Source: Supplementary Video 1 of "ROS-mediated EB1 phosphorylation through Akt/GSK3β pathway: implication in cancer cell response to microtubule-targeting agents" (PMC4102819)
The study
The authors use human cancer cell lines to ask how mitochondrial reactive oxygen species, the microtubule plus-end protein EB1 and microtubule-targeting drugs are connected. They express normal EB1-GFP, or EB1-GFP with one residue changed to alanine (T166A or S155A), in U87-MG glioblastoma cells and track microtubule growth.

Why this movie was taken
It appears to be the reference movie, normal (wt) EB1-GFP, with which the two mutants are compared; it is probably without drug, but this is not stated for the file. EB1-GFP marks the growing plus-ends of microtubules, seen as comet-like streaks. Single panel, grey scale, apparently with inverted contrast (GFP signal dark on a light background). Live fluorescence microscopy, 60X objective; 31 images at 2 s intervals, about 1 min. No clock or scale bar is visible.

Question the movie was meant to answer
How do EB1-labelled microtubule ends behave over time in a cell with normal EB1: where do they appear, how do they move, and how long do they last?

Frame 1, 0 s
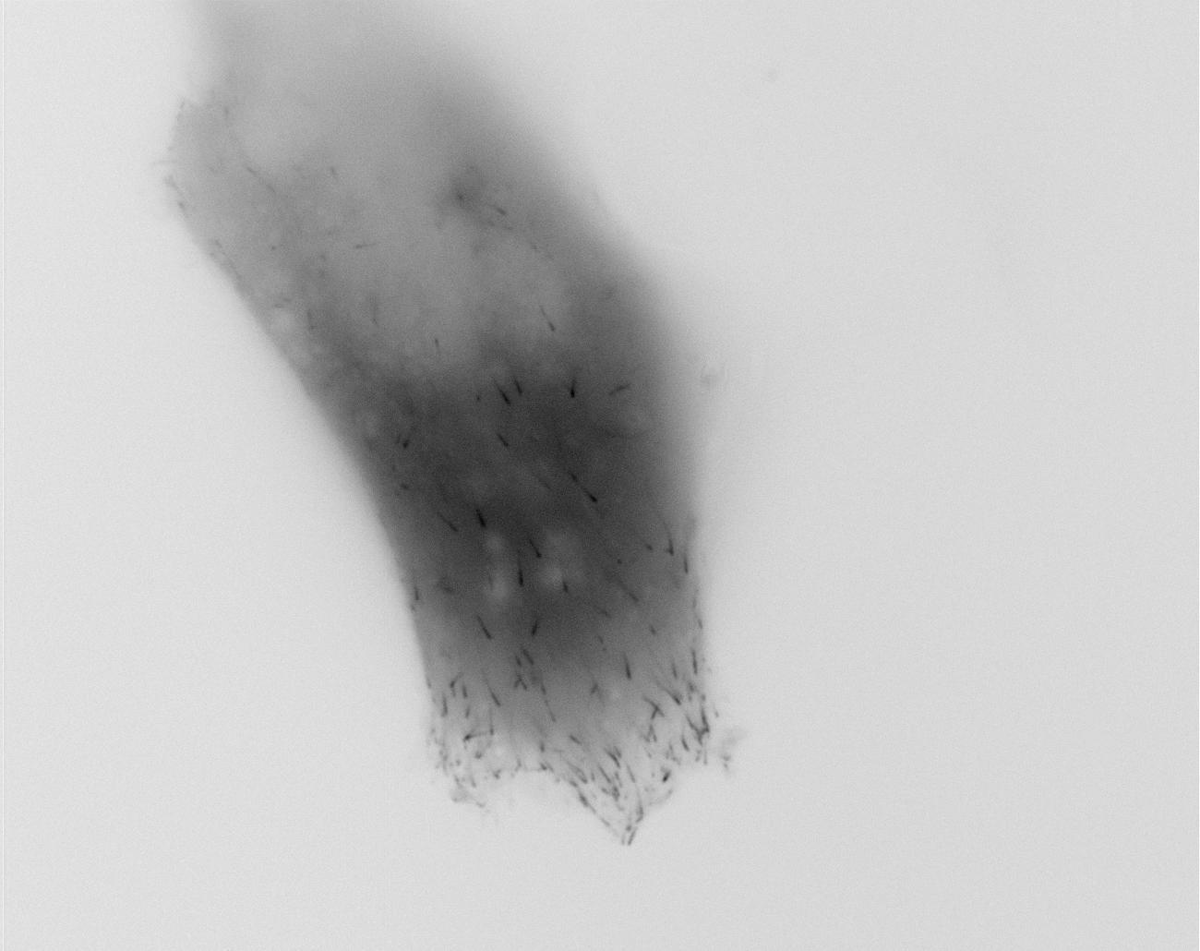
This U87-MG glioblastoma cell carries EB1-GFP, which reports microtubule ends that are growing, not the whole lattice. Microtubules lengthen by adding GTP-tubulin at their plus ends. From other work, EB1 binds the young lattice just behind the tip and leaves as GTP hydrolysis matures it, so each growing end wears a comet that fades toward the rear and disappears when growth stops. EB1 also recruits other tip proteins that help control growth and contact with the cortex. The movie should give the normal-EB1 baseline of growth direction, speed and comet lifetime, against which T166A and S155A can be judged.

At this moment many microtubules are polymerising at once. Comets line up mostly along the elongated cell body and crowd into the thin, ragged edge at one end, converging on its pointed tip. Several have a dense head facing that edge and a tail trailing inward, suggesting outward growth, though a still cannot prove it. A diffuse signal, probably unbound EB1-GFP, fills the thick cell body, where haze may hide further comets. A denser patch in the opposite half of the cell could be the centrosome, but only comets emerging from it would support that.

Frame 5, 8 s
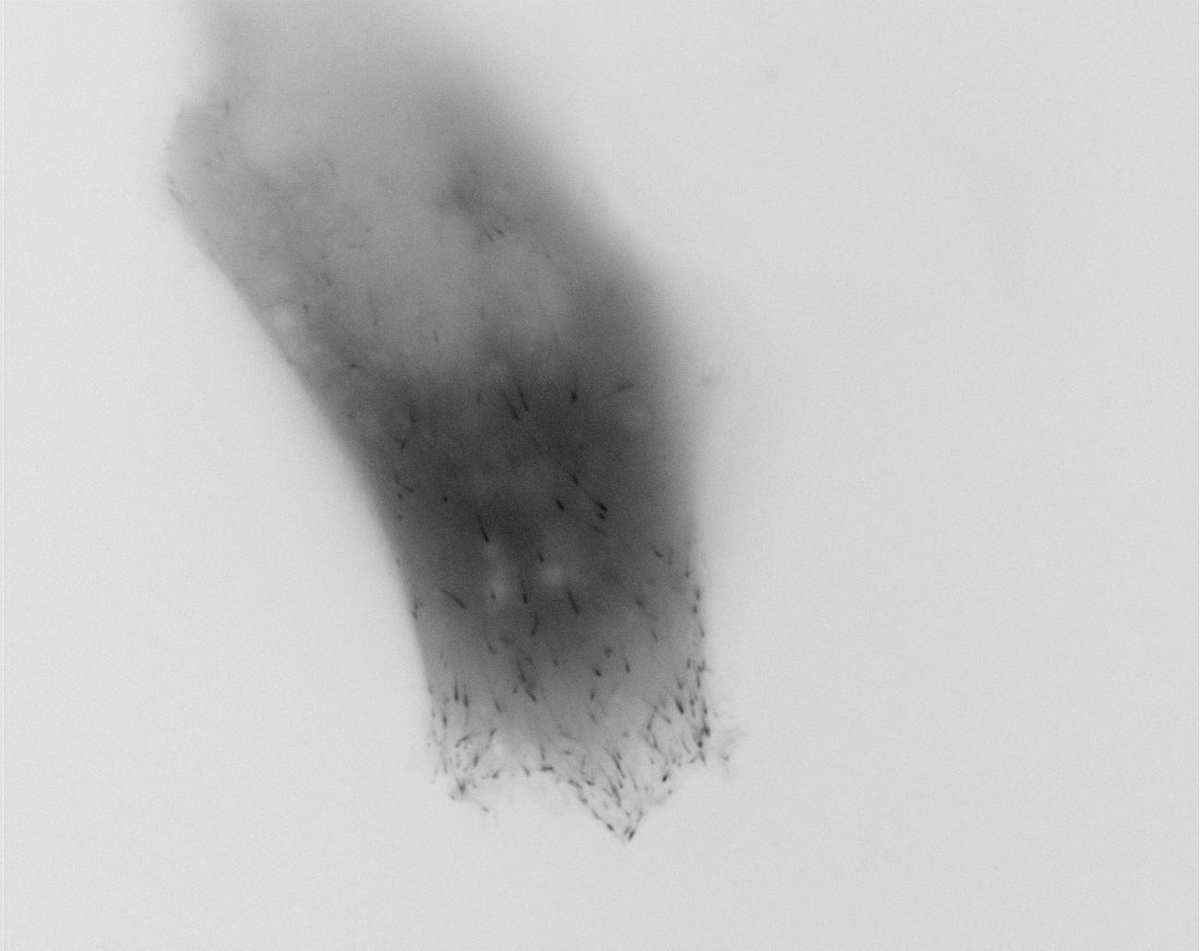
Microtubules are growing toward both ends of the cell. In the thick body most plus ends head for the ragged edge: several EB1 comets advance steadily, dense head first, along the line of their own tails, including a neighbouring pair and a long comet beside the pale vesicle-like areas. This confirms the direction guessed from the still. In the thin lobe on the far side of the dense patch, fainter comets mostly move the other way, toward the opposite end, as expected if the array spreads from a central organiser.

Near the dense patch, a small fan of comets now radiates where only one was clear before, which supports that patch being the centrosome, the likely nucleation site. Other comets first appear mid-body by about 4 s; these could be rescued microtubules, non-centrosomal nucleation or ends rising into focus.

One short mid-body comet advances for about 4 s, then fades by 6 s, probably because growth paused or switched to shrinkage, though leaving focus is possible. The ragged edge stays crowded without visibly advancing, so arriving ends probably slow or stop there as others replace them.

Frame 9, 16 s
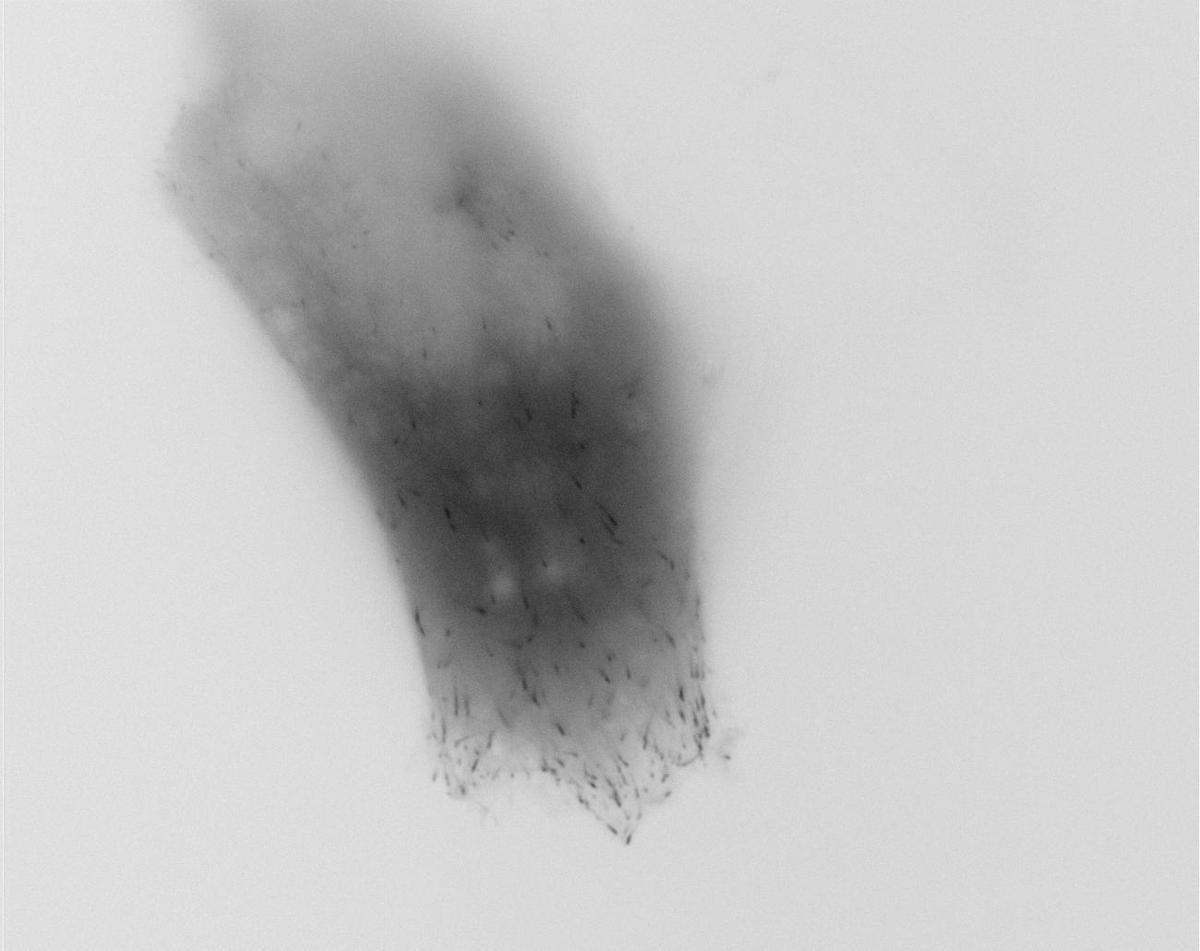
Growth continues toward the ragged edge, but individual microtubules now differ in fate. In the thick body, one prominent EB1 comet barely advances after 8 s, dims almost in place and is gone by about 14 s. That fits a plus end that stopped adding tubulin and lost its EB1-binding lattice as GTP hydrolysis caught up; a drift out of focus is still possible. Its neighbour does the reverse: a short spot at 8 s becomes an elongated comet pointing at the edge by 16 s, as expected if growth has picked up and lengthened the EB1-binding zone, though tilting into the focal plane could look similar.

The close pair nearer the opposite flank stays visible throughout and moves only about a comet length, so its growth is persistent. Comets beside the dense patch shift farther from it, strengthening the centrosome reading. The edge remains crowded without advancing; a curved comet in one corner suggests that some microtubules bend near the cortex.

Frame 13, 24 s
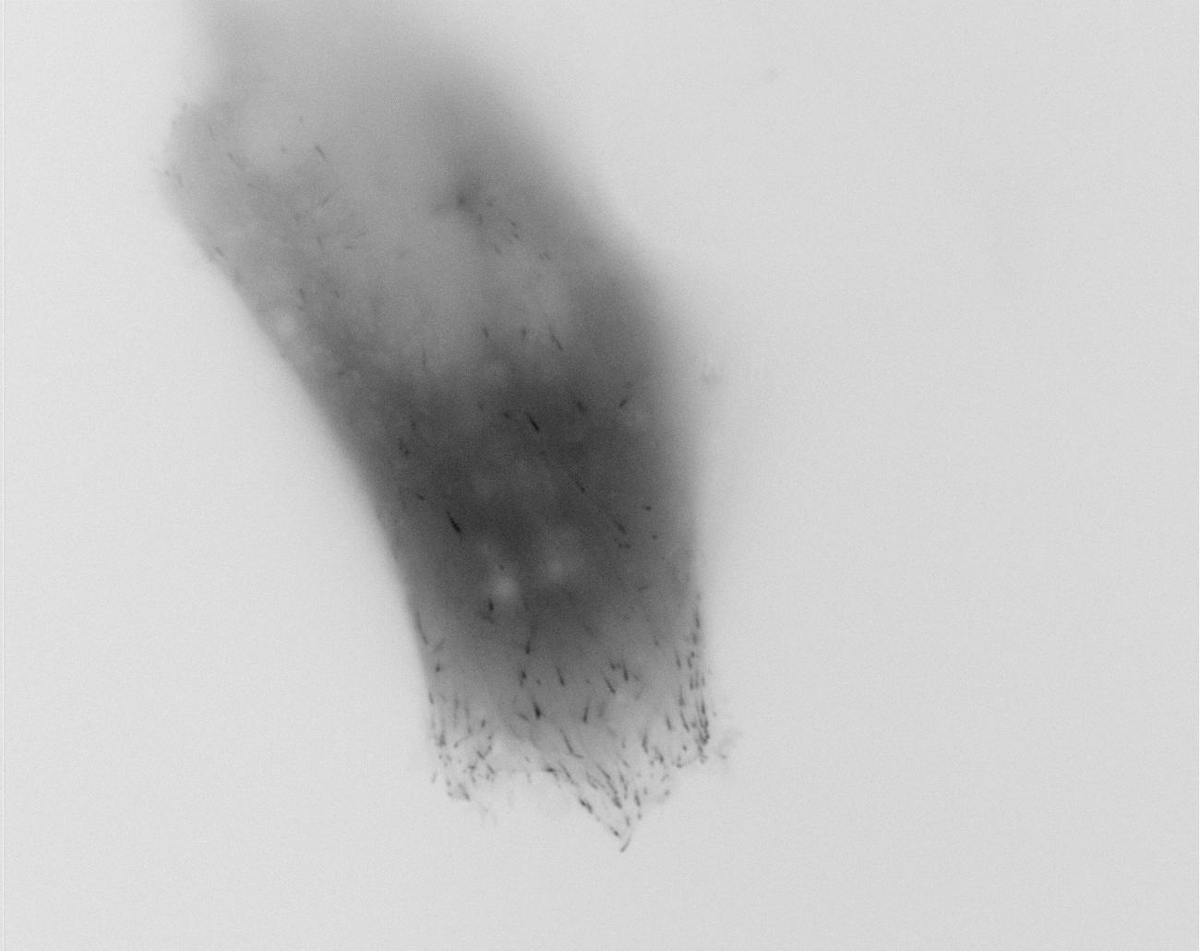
Growing ends keep diverging in fate. The mid-body comet that had lengthened by 16 s keeps a long, dense EB1 cap and creeps forward in nearly every image, so its microtubule is growing steadily. A second comet nearer the centrosome does the same after 20 s. Meanwhile the close pair dims sharply from 18 s, although its faint ends still inch forward, so growth continues with less EB1 signal. Their caps may be shrinking as growth slows, or they may be sinking out of focus; bleaching alone cannot explain it, since other comets strengthen at the same time.

In the thinner zone, comets advance toward the edge along slender tails at about the same pace as the mid-body ones. At the edge itself the signal shifts less than half as far in the same time, so ends probably slow or stall on reaching the cortex. New EB1 signal appears beside a vesicle-like area by 22 s, far from the centrosome, consistent with rescue, local nucleation or entry into focus. The edge holds its position and stays crowded, so arrivals and losses there are probably near balance.

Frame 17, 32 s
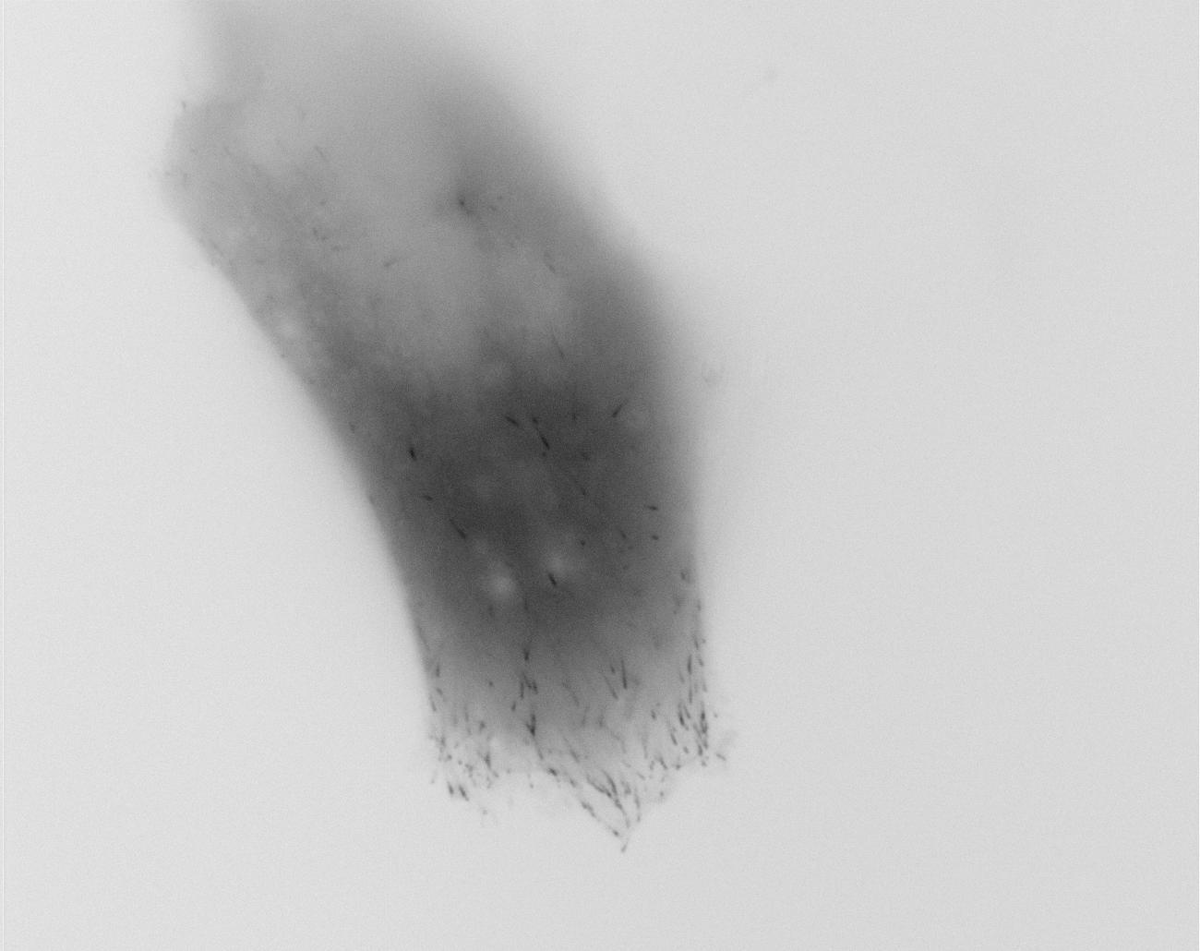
Growing ends are turning over one by one, while the population stays about constant. Of the two steady mid-body growers, the one nearer the centrosome keeps advancing with a long EB1 comet. The other now covers less than half that distance, roughly half its own pace in the previous 8 s, and its cap thins and dims by 32 s. The loss of EB1 together with the loss of speed suggests slowing growth better than a focus change alone, but the end is still visible and has not stopped.

Other ends replace such losses. An EB1 comet appears beside a vesicle-like area at 30 s and points toward the edge by 32 s, while one beside the neighbouring area hardly advances and fades by 32 s. Near one flank, weak signal condenses into a dense comet, as rescue, faster growth or entry into focus would produce. Not every end follows the long axis: one near the opposite flank grows obliquely inward.

In the thinner zone, several comets lie in file, so their microtubules may share a bundle. The edge stays put, and the putative centrosome persists with changing comets around it.

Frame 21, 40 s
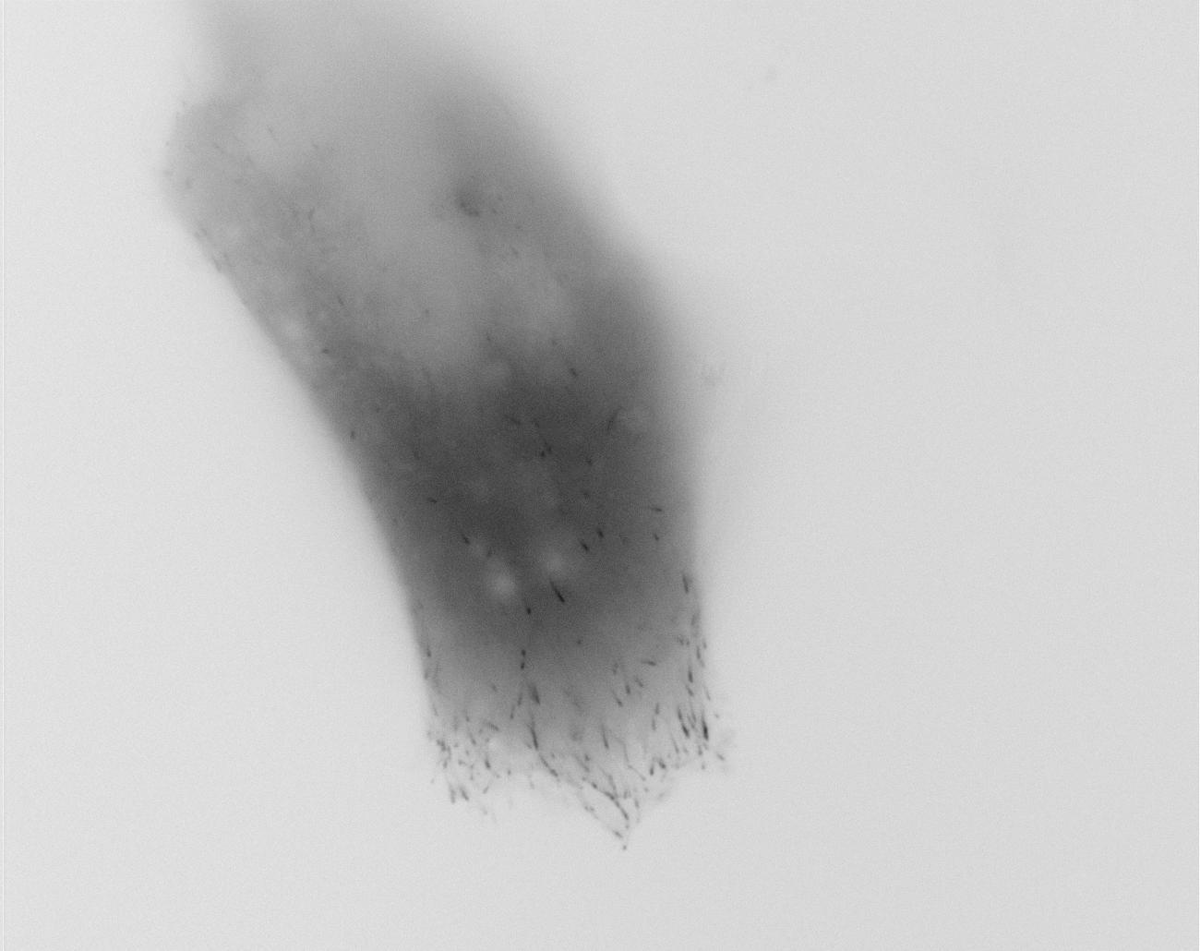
Mid-body growth is changing hands: some ends lose their EB1 caps while others gain or regain them. The comet that condensed near one flank weakens after 32 s with almost no advance and is barely detectable by 38 s, so that growth burst was short. The steady grower nearer the centrosome creeps on until about 36 s, then dims and breaks up by 40 s, and the obliquely inward-growing end also fades. Slowing or pausing would strip EB1 this way. The other long-followed grower does the reverse: dim at 32–36 s, its cap condenses again at 38 s as it continues to creep outward, so its fading was a slowdown or brief defocus and not the end of growth. The putative centrosome blurs by 40 s, so a slight focus shift may contribute to the losses.

It cannot explain everything, because the comet beside the vesicle-like area advances and lengthens, suggesting sustained growth. Beyond that area, a dense EB1 spot appears abruptly at 36 s next to an existing one, yet both barely move afterward, so appearance alone does not show sustained growth.

By 40 s, a comet has strengthened behind the file leading into the thin zone, supporting a shared microtubule track. The edge stays crowded and in place.

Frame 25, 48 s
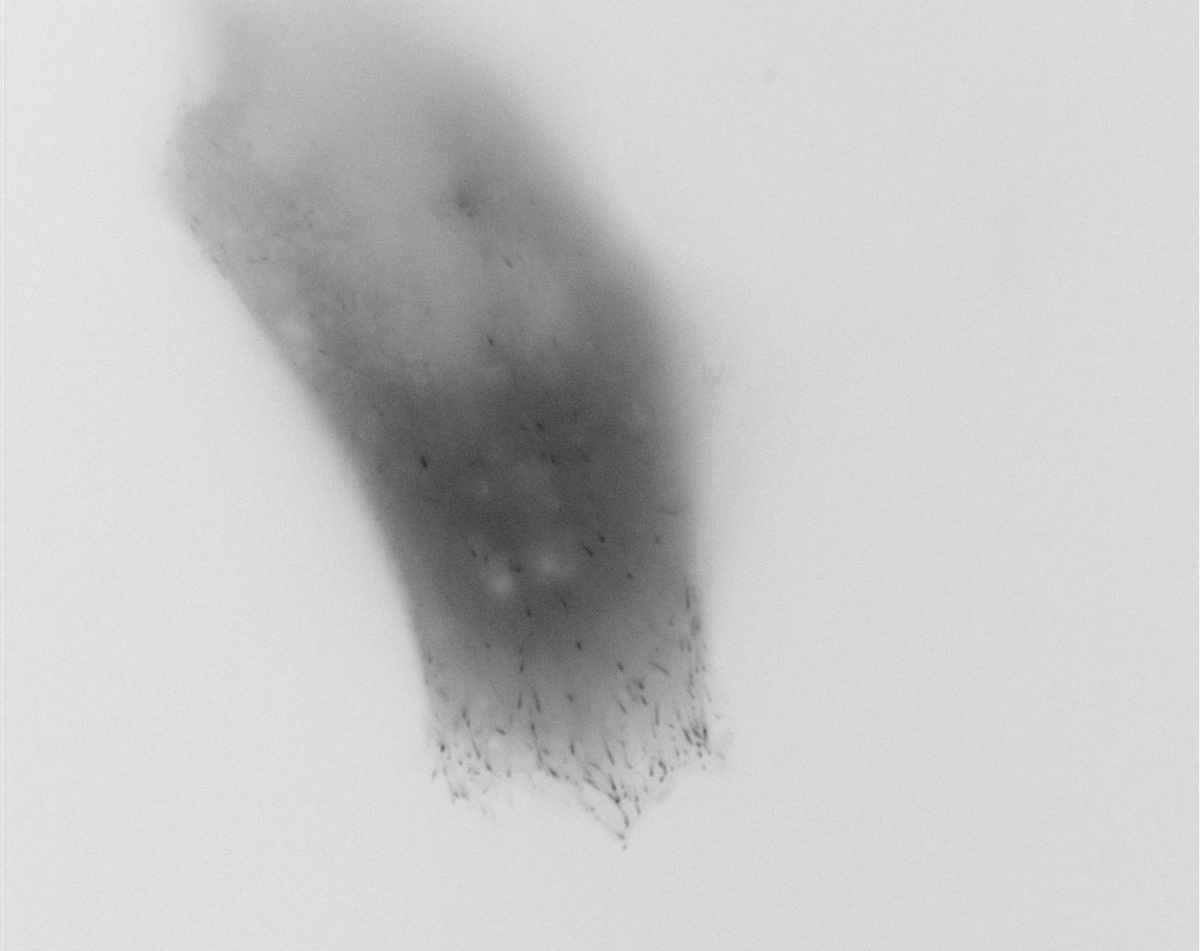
Plus ends in the thick body keep taking turns, and some regain EB1 on the line where they lost it. The long comet beside the vesicle-like area creeps outward until about 46 s and thins and dims by 48 s, so the sustained growth I inferred ended within seconds, probably in slowing or a pause. The oblique comet at the flank also fades. The long-followed grower dims near 44 s, but a comet on the same line lies farther out by 48 s, so its microtubule probably kept growing.

On the flank where a comet had faded by 38–40 s, weak signal condenses again by 44 s just ahead of the old position and advances about one comet length by 48 s. A paused or briefly shrunken microtubule that resumed growth would do this, though a second microtubule on the same path or refocusing would look alike. Another comet strengthens where the thick body begins to thin but barely moves, so a denser cap does not always come with visible elongation.

Short streaks now flank the putative centrosome, and two comets farther along creep away from it, consistent with nucleation there, though refocusing may contribute. The thin-zone file persists but partly dims, adding little evidence for a shared track. The edge stays crowded without advancing.

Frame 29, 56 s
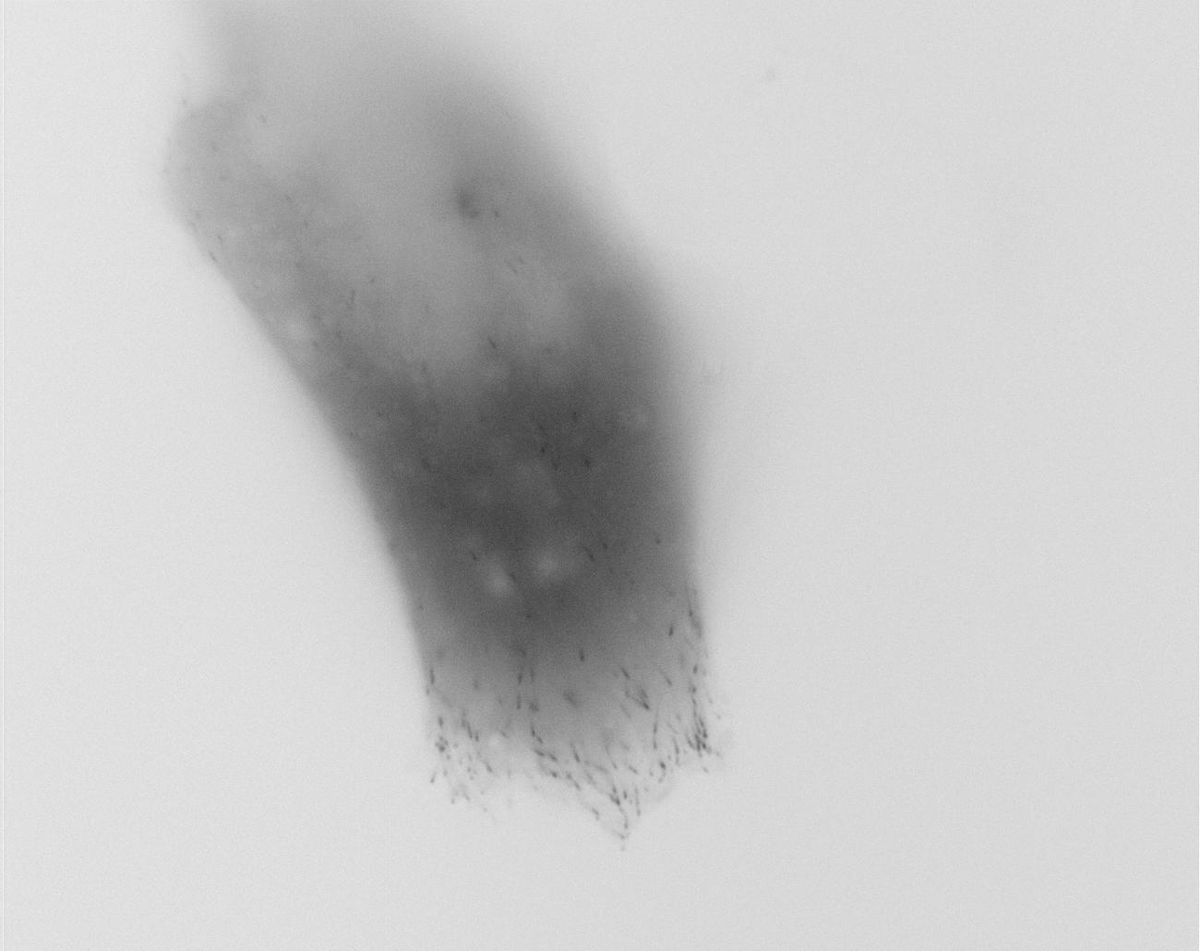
Plus ends keep replacing one another, and slow outward growth is becoming distinguishable from a stall. The dense comet that resumed near one flank now holds its place and fades almost completely by 56 s. That suits an end whose EB1-binding cap decays without renewal, although leaving focus remains possible. The comet where the body begins to thin, almost still until now, creeps toward the edge and weakens only at the end, so it is growing, but slowly. A spot between the vesicle-like areas also inches outward before dimming.

Replacements gather deeper in the body, where one EB1 comet sharpens at 52 s, a neighbour by 54 s and another by 56 s, too briefly to tell new growth from entry into focus. Near the opposite flank, a comet that strengthens around 50 s persists and moves slightly outward.

The spot beside the putative centrosome shows no clear departure, but two faint ends farther along keep inching away from it, so growth outward from that region continues slowly. The edge remains crowded and stationary, so turnover there continues without net protrusion.

